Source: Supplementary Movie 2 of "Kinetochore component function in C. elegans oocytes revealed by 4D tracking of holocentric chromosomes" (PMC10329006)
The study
The authors film the first meiotic division in live C. elegans oocytes in 3D over time, track chromosomes and spindle poles, and test what individual kinetochore components do.

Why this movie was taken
It is an example of the 4D imaging of an oocyte dissected out of the worm (ex utero), apparently an unperturbed control, as no treatment is given. Left: 3D projection of fluorescence, with mCherry::HIS-11 histone H2B (magenta, chromosomes) and GFP-tagged tubulin (green, spindle microtubules). Right: the matching tracking spots; coloured spots mark chromosomes and white spots mark spindle poles. Stacks of 30 planes, 0.3 µm apart, were taken every 10 s on a spinning-disk confocal. The file has 200 frames, so frames need not match single time points, and the view may be rotated. A clock in seconds is printed in the last frame but not in the first; it is probably relative to anaphase onset. The size of the grid squares is not stated.

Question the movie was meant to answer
How do the individual chromosomes and the spindle poles move and become arranged relative to each other during the first meiotic division?

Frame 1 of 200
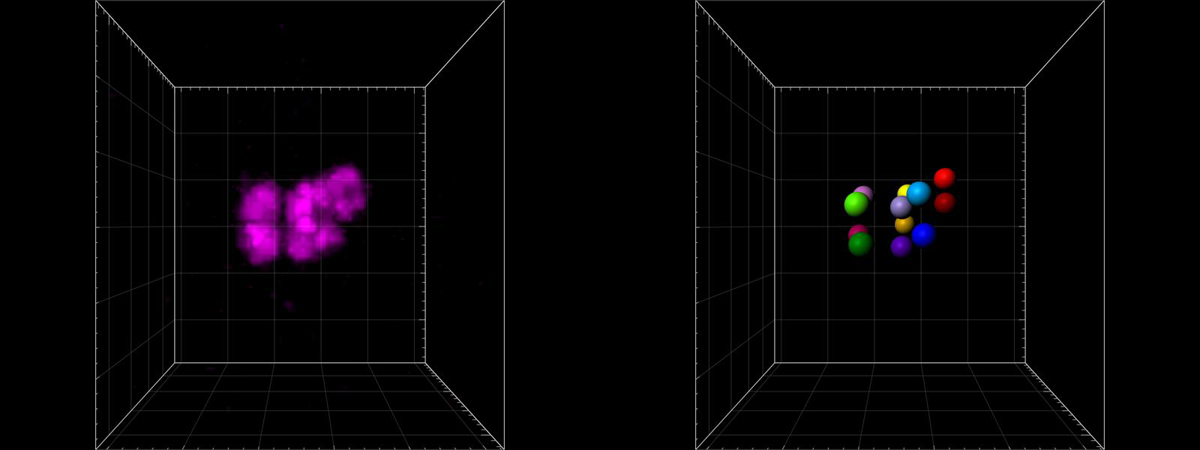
The system is the first meiotic division of a *C. elegans* oocyte, which separates homologous chromosomes so that one set can be discarded in a polar body. The oocyte normally carries six bivalents, each a pair of homologs joined by a crossover. Earlier work shows that its spindle assembles without centrosomes: microtubules gather around the chromosomes and are focused into two poles. The chromosomes are holocentric, and their kinetochores wrap each half-bivalent like a cup, while a ring complex encircles the middle. How these kinetochores contribute to orientation, alignment and segregation is what the study asks. This apparently unperturbed oocyte shows the normal choreography.

Here the homologs are condensed and still paired. Histone H2B marks compact, two-lobed bodies, clearest in the group set apart from the rest, where a narrow cleft probably marks the junction between homologs. The tracking resolves twelve spots in six colour-matched pairs, consistent with two homologs per bivalent. Most pairs share roughly one axis, but the bivalents are staggered, with one lying off to the side, so they do not form a tidy plate in this view. This probably precedes anaphase. No tubulin signal or pole spots appear, so either the spindle is not yet organised or that channel is not displayed; this frame cannot tell which.

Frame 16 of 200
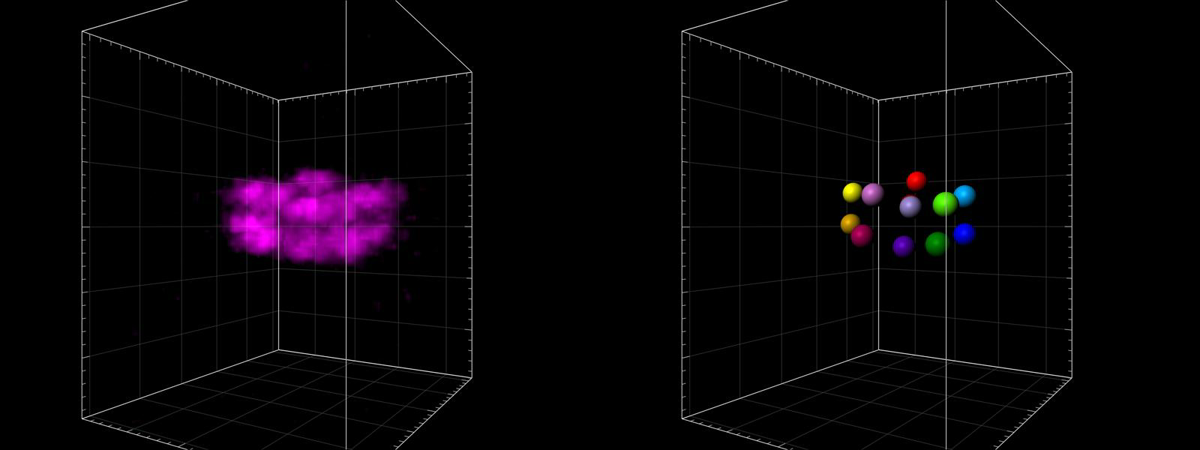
The six bivalents keep the same arrangement while the view turns around them. Every tracked homolog stays at its level along the shared axis, and homologs stay the same distance apart, so no movement or separation is visible and the recording is probably paused at one time point.

The new angle changes how their order reads. The pairs are spread in depth, and the histone signal now forms a broad slab two tiers thick, with one homolog of each visible pair above its partner. The earlier note's "no tidy plate" was too pessimistic: the bivalents are largely co-oriented and form a loose plate, though one pair still sits nearer one side, its lower homolog now hidden.

How the spots shift with rotation suggests five bivalents around one, a pattern known from pole-on views of worm metaphase I. If so, microtubules have probably already aligned the homologs toward opposite poles, although no tubulin or pole spots appear yet to confirm that.

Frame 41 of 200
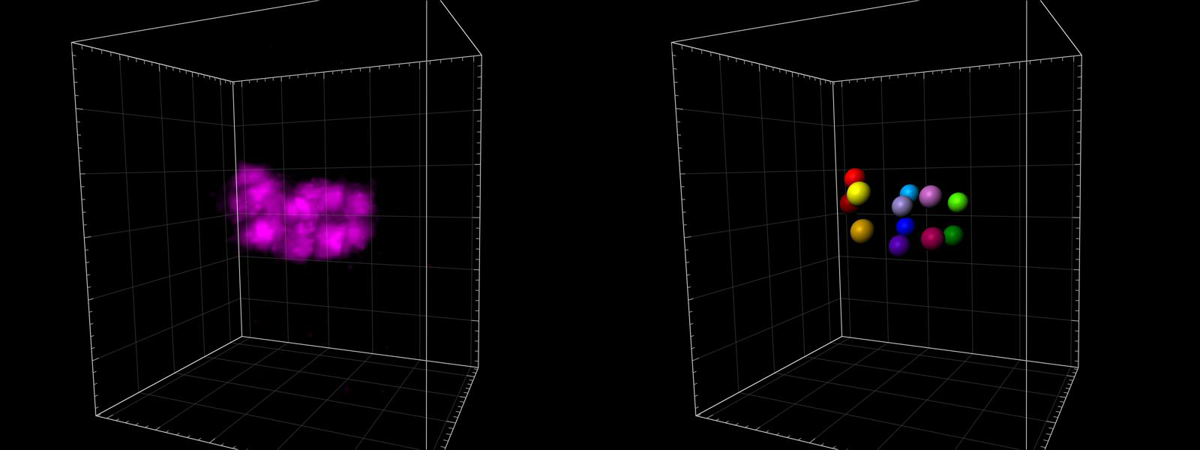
The bivalents have not moved. Through roughly a quarter turn of the view, each homolog keeps its level and the pairs keep their spacing apart from perspective, so this is probably still one held time point.

The side view does support the earlier guess of five around one. A single bivalent stays near the middle as the other five swing around it, although the ring is loose and oval, so the histone slab looks narrower from this side. The two-tier layout persists from every angle, meaning the homologs really are stacked along a common axis, presumably the future segregation axis.

The outlying bivalent now shows its formerly hidden homolog. Its homologs lie closer together than in the other pairs and it sits displaced toward one pole side. Probably its alignment or poleward tension differs slightly from its neighbours', but tracking error could contribute. With neither tubulin nor poles shown, the forces holding this arrangement cannot be seen.

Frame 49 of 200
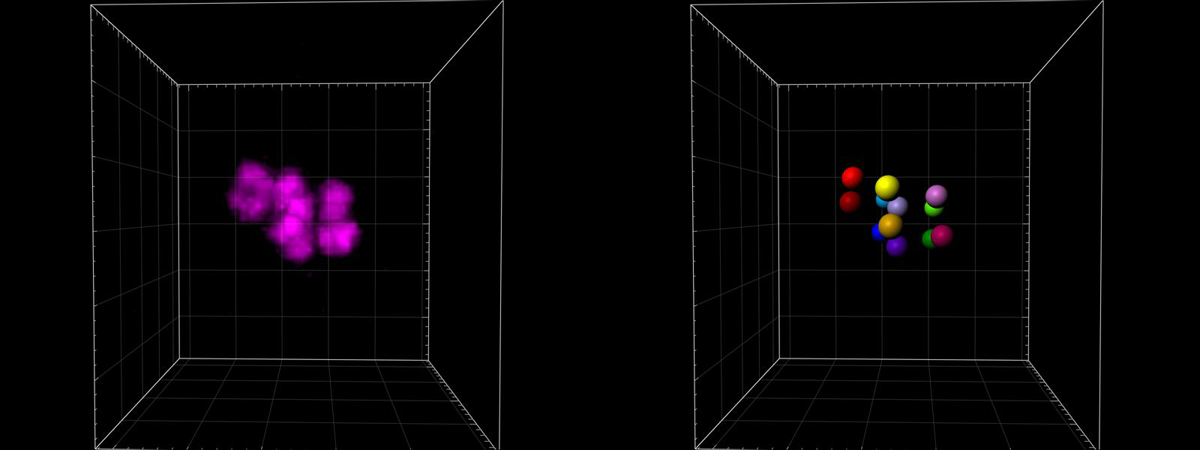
Nothing has moved: the homologs keep their heights and spacing within each pair while the view swings round, so this is probably still the same held moment before anaphase. The narrowing of the histone mass, and its brighter middle, come from bivalents lining up in depth rather than from chromosomes gathering or compacting.

This angle separates the outlying bivalent clearly from the other five. Its two homologs lie about two-thirds as far apart as most pairs, as they did from the side, and remain nearly stacked. Foreshortening is therefore an unlikely explanation. Its midpoint is also shifted well toward one prospective pole, so co-orientation looks better established than alignment. Perhaps this bivalent is still congressing or under less tension, but a static view cannot show that.

Two bivalents at the opposite edge now overlap, and the dim waist between their tiers fits homologs that are distinct but still paired. Tubulin and pole spots remain absent.

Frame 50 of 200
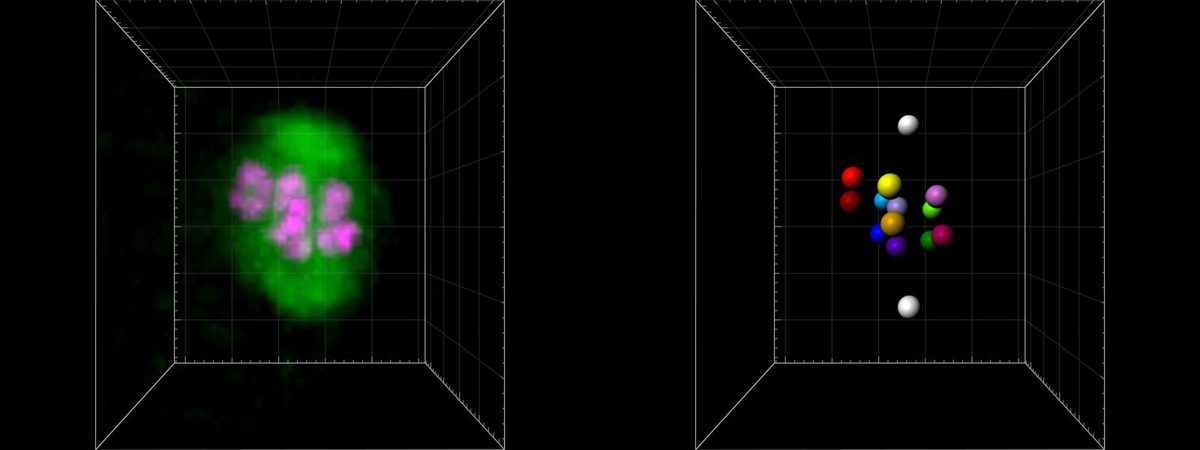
The oocyte already has a bipolar spindle. Tubulin and both pole spots appear in a single frame while the homologs keep their places, so the display was switched on and microtubules did not suddenly assemble. This settles the first note's uncertainty: the earlier absence of tubulin says nothing about spindle assembly.

Microtubules form a broad oval, densest toward two blunt ends, as expected when poles are focused without centrosomes. The homologs of each bivalent lie one above the other along the pole-to-pole axis, supporting bi-orientation. Five bivalents sit close to the midzone, as in metaphase, with paired homologs about a fifth of the pole separation apart. Tubulin runs between the chromosome columns, consistent with the lateral bundles known from worm oocytes, although single microtubules are not resolved.

The outlying bivalent lies nearer one pole, at the spindle's dimmer flank. Sparser microtubules there may explain its poor alignment and shorter homolog spacing, but this is a guess.

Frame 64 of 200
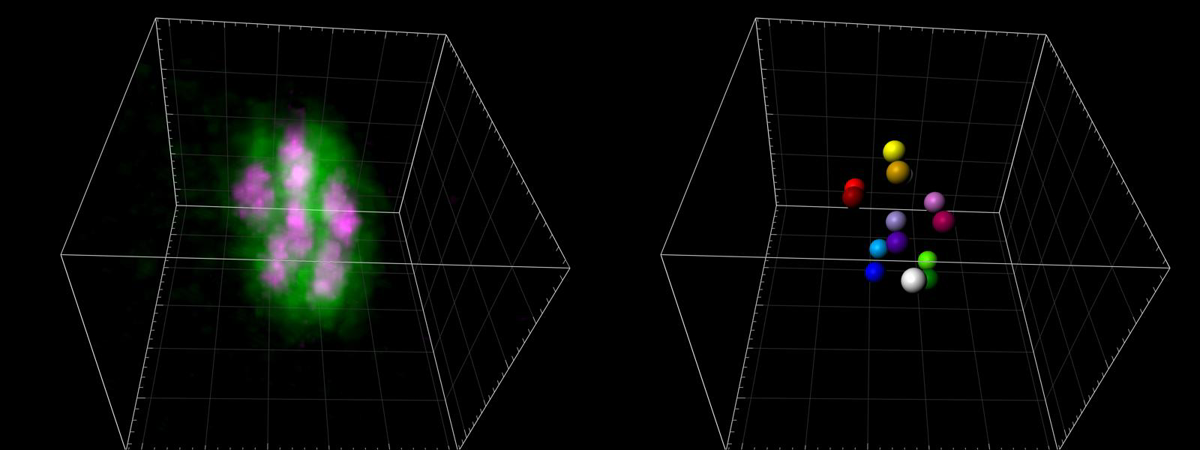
The oocyte's spindle and bivalents are holding position. The view tilts toward the spindle axis, so one pole comes forward and the other passes behind a bivalent. The shrinking gap between homologs is therefore foreshortening, not pairs being pulled together: homolog spacing and pole separation shrink broadly together, which supports homologs facing opposite poles along one common axis.

This oblique, nearly end-on angle gives the strongest evidence yet for five bivalents around one. A single pair sits in the middle, with the other five around it in an uneven oval. The outlying bivalent is one of these five, so its place across the spindle looks normal and its oddity is mainly its shift toward one pole.

Tubulin fills the lanes between bivalents, consistent with lateral microtubule bundles passing alongside them. Tubulin no longer looks concentrated at the ends because the poles now project over the chromosomes. Histone streaks and spindle depth are probably exaggerated by poorer axial resolution, so they do not show stretched chromosomes.

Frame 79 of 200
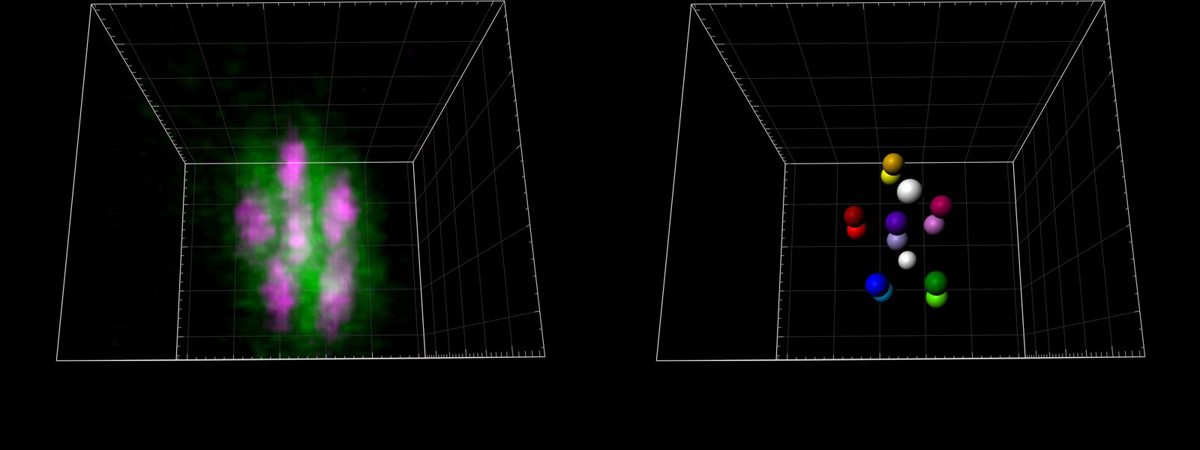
The bivalents are still holding their metaphase-like arrangement while the view swings through the spindle's end and out the other side. The apparent closing and reopening of homolog pairs is therefore rotation, not oscillation or separation.

The pole-on moment is a good test of orientation. As the two pole spots come nearly into line, all six homolog pairs also nearly eclipse, then reappear with their order reversed. Each bivalent thus lies roughly parallel to the spindle axis, as expected if microtubules have bi-oriented its homologs. Alignment is not perfect: one pair eclipses earlier and another later than a neighbour at a similar level. This suggests small individual tilts, although perspective adds some of the difference.

The central bivalent sits just beside the pole-to-pole line, with the other five around it in an uneven oval. Tubulin fills the lanes between them, again consistent with lateral bundles. The vertically drawn-out chromosomes probably reflect axial blur.

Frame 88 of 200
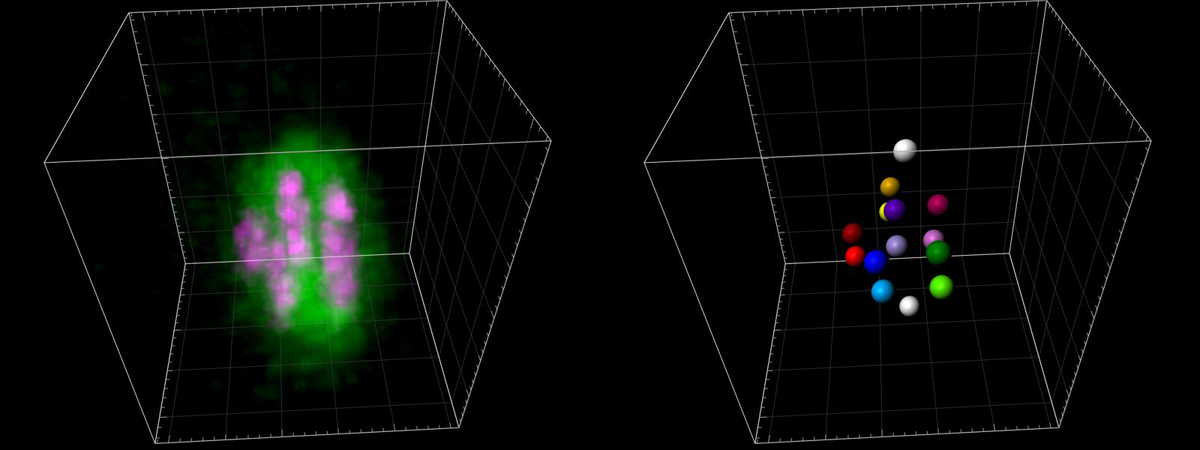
The spindle and its bivalents are still holding their metaphase-like arrangement. As the view swings away from the pole-on angle, the apparent pole separation slightly more than doubles and most homolog gaps roughly double with it. This is recovered foreshortening, not anaphase: in the central bivalent the gap stays near a quarter of the pole separation, as expected if its homologs are still joined and facing opposite poles.

Tubulin again forms dense caps around and somewhat beyond both pole spots, outside the chromosomes. This supports the earlier reading that the polar enrichment was hidden only by looking along the spindle, and it fits broad acentrosomal poles rather than sharp points.

The outlying bivalent keeps its shorter gap, about two-thirds of the central pair's, and again shifts toward one pole as the axis opens out. Its offset therefore persists across views, but a held moment cannot show whether it is congressing, oscillating or mislocated by tracking.

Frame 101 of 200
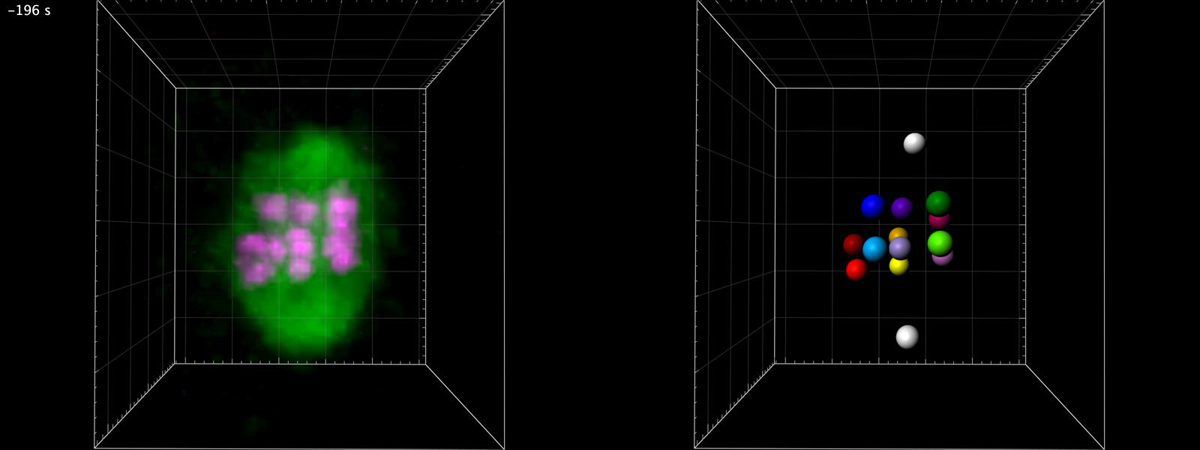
The spindle is still in its metaphase-like state, and a clock now dates it at −196 s. If zero is anaphase onset, as seems likely, the homologs should not begin to separate for about three minutes. They have not: homolog gaps barely change from the last oblique views. Most of the shift of front and rear bivalents along the axis is the view swinging round, but as the clock appears the bivalents and poles also jump to a new arrangement in one frame. The held moment has probably given way to the next stack, with the spindle slightly tilted between them and the poles appearing about 5% farther apart.

With the pole axis nearly fully extended, the best-placed pairs span about one fifth of the pole separation, so my earlier quarter was inflated by the oblique view. Tubulin caps both ends, leaving the chromosomes about midway, as expected of opposed, roughly balanced forces on joined homologs.

The bivalents are staggered along the axis, probably partly because the plate is seen slightly tilted. The outlying bivalent still lies poleward of the spindle midpoint and has the shortest gap even allowing for depth.

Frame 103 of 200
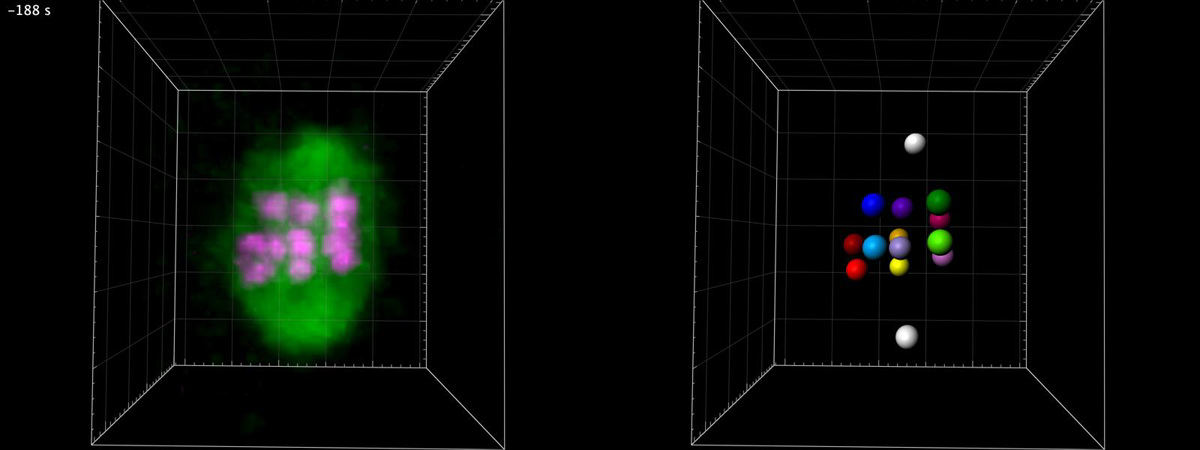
The spindle shows no change in its metaphase-like state as the clock runs from −196 to −188 s, but these frames cannot test it. The histone and tubulin patterns are identical apart from the last of the view's rotation, which also accounts for the slight shifts of front and rear bivalents, so one stack is being repeated. Pole separation and homolog gaps are therefore constant by construction.

The stillness says nothing about balanced forces, slow congression or small oscillations. What this stack does show is the arrangement at one moment: homologs still joined, poles far apart, and the outlying bivalent off-centre toward the same pole as in the held view.

One refinement: a bivalent at the rear, beside the pole-to-pole line in this view, also has a short gap, only partly explained by its depth. Homolog spacing thus probably varies among bivalents rather than being reduced in only one.

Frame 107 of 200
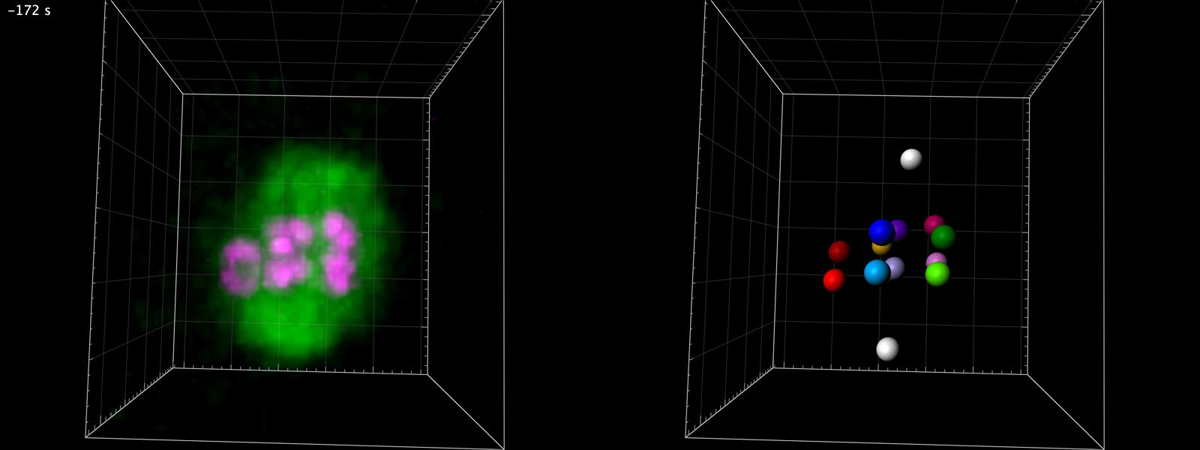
The spindle turns as a unit while its homologs stay joined. The reference box barely moves, so most of this is now real motion rather than the rotating view: the pole axis swings about 5°, and nearer bivalents shift against farther ones as in a tilt or roll. The spindle moves in two jumps, at −184 and −172 s, with a still stretch between them, because the display changes only when a new stack arrives; on this clock that is about every 12 s, close to the stated 10 s.

Pole separation dips about 5% and recovers, and most homologs remain about one fifth of that distance apart, so there is no sustained shortening and no anaphase. Opposing forces on joined homologs probably remain balanced. In worm oocytes dynein later rotates the spindle while it shortens; without shortening or a visible cortex, drift or cytoplasmic flow explains this turn equally well.

The chromosome plate looks more level, but this is mostly tilt. Measured along the pole axis, the outlying bivalent is still displaced toward the same pole and has the shortest clearly visible gap, so it has not congressed. Its histone signal now forms a ring with a dim centre, perhaps homologs touching at their edges.

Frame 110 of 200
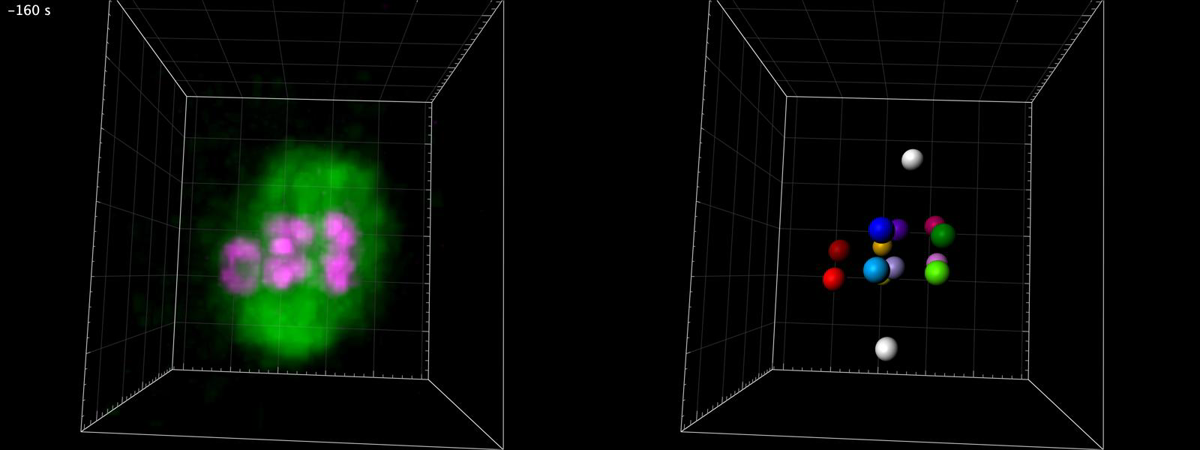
The spindle and bivalents do not change over these 12 s, from −172 to −160 s, because the display repeats one stack throughout: the histone and tubulin patterns are identical, including the outlying bivalent's ring. The arrangement it shows is still metaphase-like, with homologs joined. The better-placed pairs span about one fifth of the pole separation, and the outlying bivalent only about 15%, with its midpoint still off-centre toward the same pole. The nearer homologs creep slightly relative to those behind them, uncovering more of the central bivalent's homologs, but the reference box turns with them, so this is a small change of view and not chromosome movement.

Whether the real turn seen just before continued therefore cannot be judged here. A repeated stack adds no independent evidence for balanced forces, against slow congression, or for choosing between a brief adjustment and sustained rotation.

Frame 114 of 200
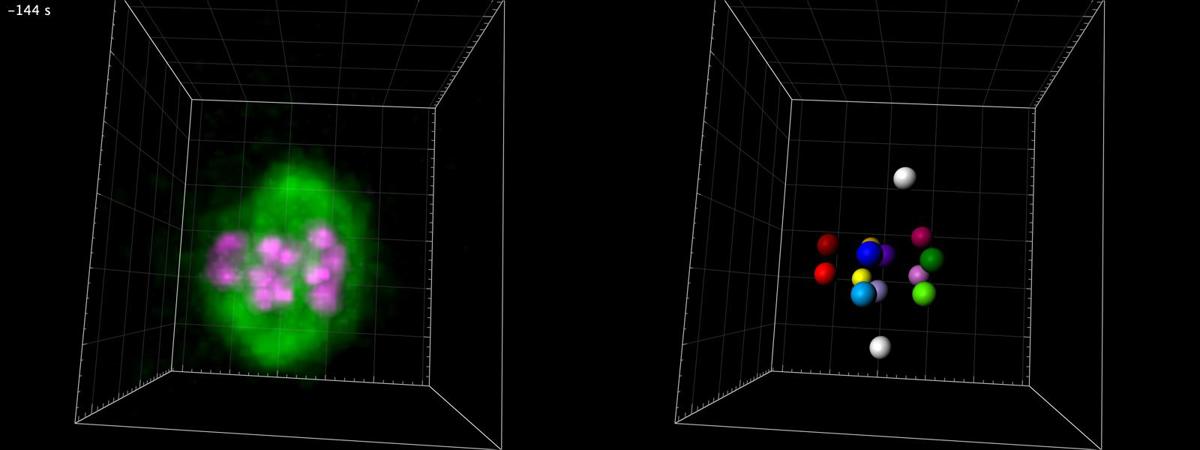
The spindle is moving again: it rocks as a unit while its homologs stay joined. In two jumps with a hold between, matching stack sampling, the pole axis leans about 7–8° and swings back, so the earlier turn looks like irregular rocking rather than a one-off adjustment or steady rotation.

The tracked poles end about 10% closer together, yet the homolog gaps hardly change and the pairs stay together, so anaphase has not begun. A pure out-of-plane tilt should shorten both, so the spindle may be starting to shorten. In worm oocytes, shortening is known to precede anaphase, but the tubulin outline shrinks less than the pole distance, leaving this tentative.

The outlying bivalent now lies close to level with the spindle midpoint, while most others shift toward the pole it had been displaced toward. This could be congression, but a tilt carrying nearer and farther bivalents in opposite directions could produce much of it. Its gap remains the shortest and its histone ring persists.

